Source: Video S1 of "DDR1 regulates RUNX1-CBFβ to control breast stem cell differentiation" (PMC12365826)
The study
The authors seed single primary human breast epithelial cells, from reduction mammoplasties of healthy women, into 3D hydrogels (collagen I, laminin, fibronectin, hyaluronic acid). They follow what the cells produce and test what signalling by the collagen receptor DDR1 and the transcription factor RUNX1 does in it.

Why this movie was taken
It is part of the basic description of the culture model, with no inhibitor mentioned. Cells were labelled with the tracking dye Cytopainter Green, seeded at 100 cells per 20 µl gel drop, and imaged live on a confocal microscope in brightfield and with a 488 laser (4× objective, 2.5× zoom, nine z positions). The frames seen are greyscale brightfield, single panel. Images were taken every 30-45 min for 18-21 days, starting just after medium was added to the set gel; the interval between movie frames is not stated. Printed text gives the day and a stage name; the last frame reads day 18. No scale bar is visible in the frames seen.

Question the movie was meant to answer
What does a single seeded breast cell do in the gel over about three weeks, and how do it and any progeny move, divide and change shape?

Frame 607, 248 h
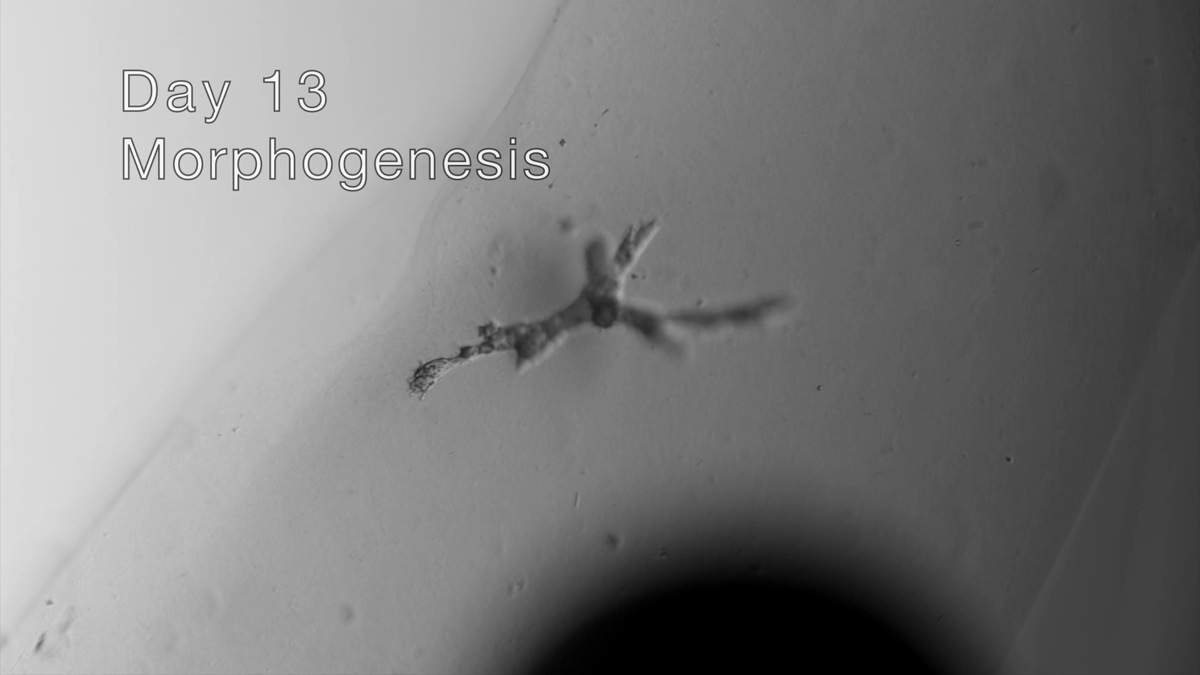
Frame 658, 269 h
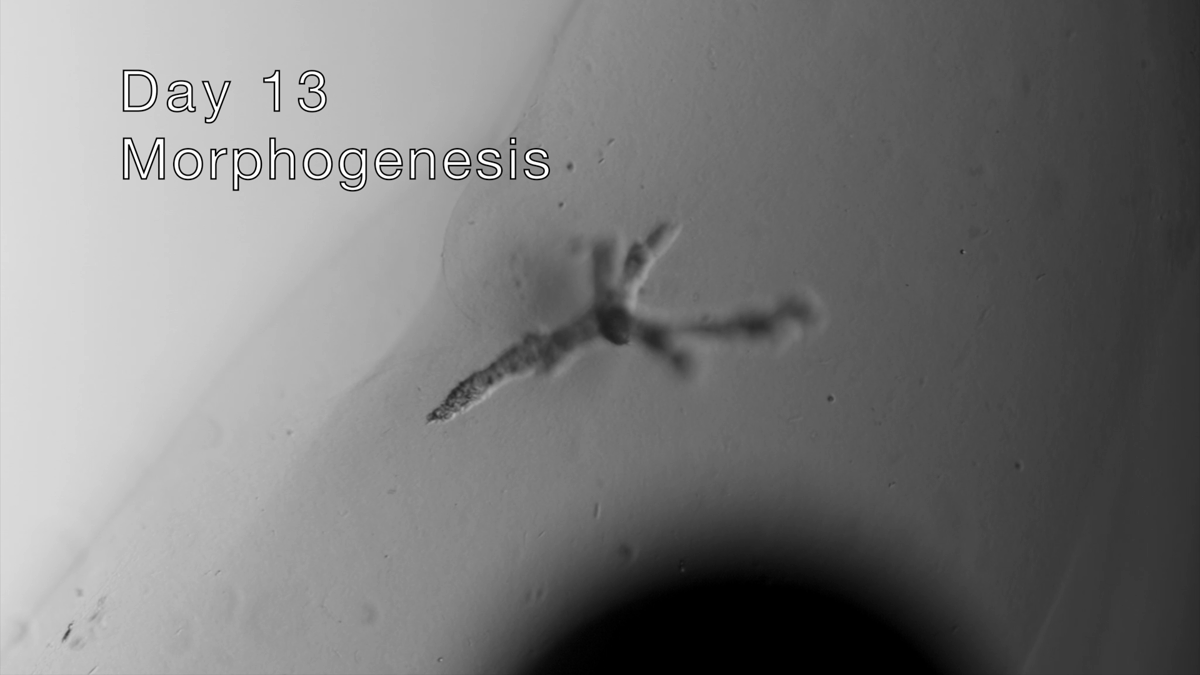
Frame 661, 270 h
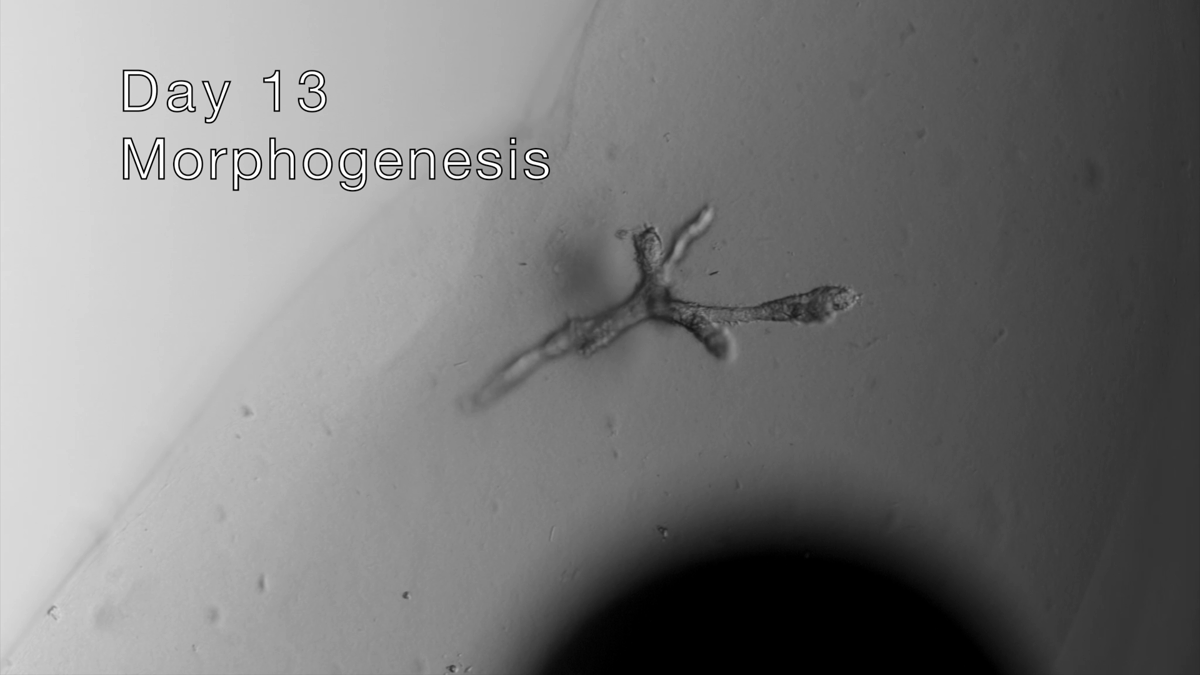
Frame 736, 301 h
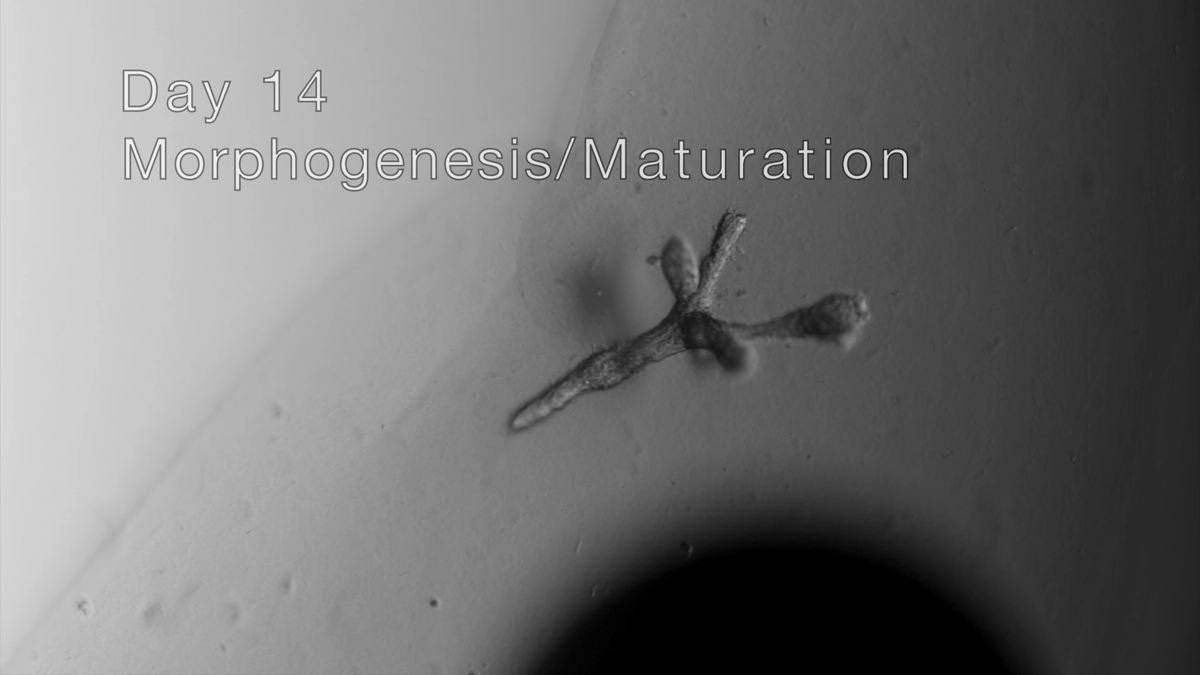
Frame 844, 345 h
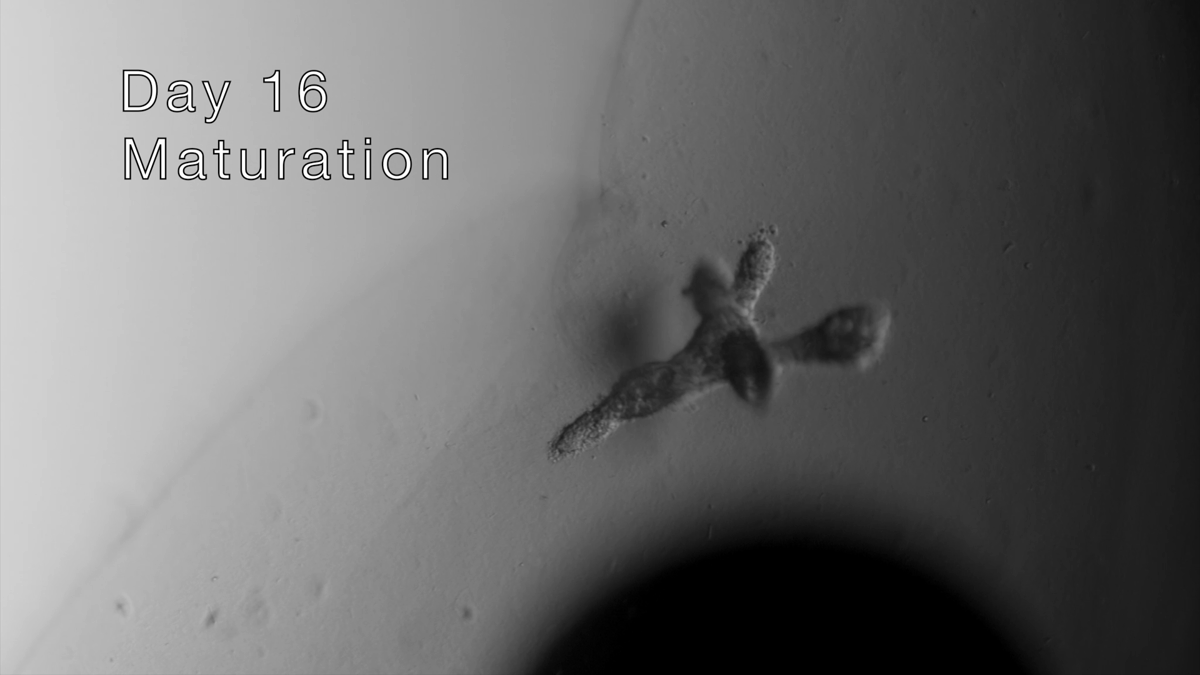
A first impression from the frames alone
The free gel edge folds into a cusp that points at the organoid and persists. The edge is a smooth arc early on. It dents from about 222 h and forms a sharp indentation by 248-269 h. By the last days two arcs of the edge meet in a cusp close to the colony, with fine lines or folds between cusp and tissue at 403-432 h. The notes describe an inward bend; the late cusp and folds suggest a buckled, plastically deformed surface, since they remain after the colony stops changing. Inference: one organoid near a free boundary reshapes its own container, and the asymmetry could feed back on which arms grow or retract.

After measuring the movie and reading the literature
Gel edge folds inward beside a breast organoid
In the one movie available, the smooth rim of a floating collagen drop was drawn in next to a growing human breast organoid and became a sharp notch with fold lines; the organoid's pull is the likely cause but was not tested.

The decisive tests are missing. There is one movie, one organoid and one notch, and no empty drop, depth stack or force release. The only test of cause I could run, whether gel between rim and organoid was being drawn in, failed to support the idea for the period when the dent formed.

What is seen is clear. A single human breast cell grew into a branched organoid near the rim of a collagen drop. The rim was a smooth arc for eight days. At 200-206 h, as branches lengthened, a contour bent inward beside the colony. Within one unbroken stretch it deepened from 60 px at 206 h to 164 px at 269 h, with one small step back at 231 h. Hand-picked flank points moved 23-63 px. The scale is about one micrometre per pixel, inferred. Two arcs later met in a notch facing the colony, with fold lines. View jumps at five places change its appearance but not its presence.

The likeliest cause, at about 70%, is the organoid pulling on a free edge. Methods say the gels were lifted off the plastic. Human mammary organoids pull collagen over long distances and shrink floating gels, and place and timing fit. Against this, tracked gel on the rim side moved inward no more than gel beyond the colony during frames 337-659: excess 1 px, interval -10 to 43. A large excess of 70 px in frames 661-963 rests on patches overlapping tissue or shadow; only 2 and 9 clean patches remained. A small excess existed before any dent. The patches are too few to exclude pulling, but they do not show it. Whole-drop shrinkage and a weak spot from lifting remain possible.

The first reader's stronger wording is not supported. The notch stays 192-194 px from the colony for the last 29 h while colony area is steady, yet a living colony can keep pulling, so persistence is not plasticity. Two fold lines separate from 9 to 30 px, so the surface is not frozen. A true crease cannot be told from overlapping lobes. Effects on arm growth are untested.

The source passages and figures I opened do not report it; Fig 1B frames the edge out. The nearest opened paper shows organoids in collagen droplets deforming those droplets most where branches lie. What is left is a notch with folds beside one human breast organoid. Colony-free drops, z planes and blebbistatin or detergent would decide it.

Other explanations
1) Whole-drop contraction, drift or turning, or colonies outside the frame (100 cells per drop): about 15%. For: bulk gel shift is seen from the first run, 19,15 px in frames 1-193, and edge-side excess of 5-8 px precedes the dent. Against: 164 px beside the colony versus 23-63 px on the flanks.

2) Weak spot or tear from lifting the gel at day 0, opening late: about 8%. For: gels were lifted with a pipette tip. Against: edge smooth until about 195 h.

3) Local digestion or softening of the gel: about 4%. It needs loss of gel; the failed flow test does not exclude it.

4) Focus, view or shading artefact: about 3%. Against: steady deepening within one unbroken run. It does affect the late look of folds, which change at frame 967.

Separate from cause: a locked-in plastic buckle. Collagen around these organoids can deform plastically, but fold lines are still separating at the end and no force release was done. Two surface lobes at different heights overlapping in projection would also look like a cusp; not separable without z planes.

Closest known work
Nearest: PMC12366776 (opened, passages). Mouse pancreatic cancer organoids in collagen droplets: droplets deform visibly and anisotropically, large ones contract 12% by day 6, and the most deformed areas coincide with organoid branches. Same: an organoid reshaping its own droplet boundary near branches. Left as new: normal human breast cells, a lifted 20 ul drop with the organoid near the rim, and a sharp notch with fold lines, not described in the passages read.

PMC8115695 (opened, passages): human mammary organoids pull collagen towards branch tips over long range, gels shrink to about half diameter, and a plastic collagen cage survives Triton. Differs: no free-edge notch in the passages read.

PMC4582177 (opened, passages): floating gels with human basal-cell structures contract from about day 12; alveoli need floating gels and contractility. Differs: gel size only.

PMC5799209, PMC10336752 (not opened, abstracts): compressed soft solids form sharp self-contacting surface creases; no organoids in the abstracts.

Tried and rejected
Gel convergence as proof of pulling: dropped. With tissue and shadow patches removed it was absent at dent formation (-5.8 px, n=3 and 25) and could not be measured later (n=2 and 9). The -25% affine area change in 661-963 is also not used: median residual 30 px and a shadow fixed to the camera; the run with the dent gave +1.1%.

Colony area across view changes is not comparable (36.6 to 27.9 thousand px at frame 967). Notch distance across frame 967 likewise. Edge following relied on hand anchors because captions cover part of the edge. Growth feedback not pursued: one colony.

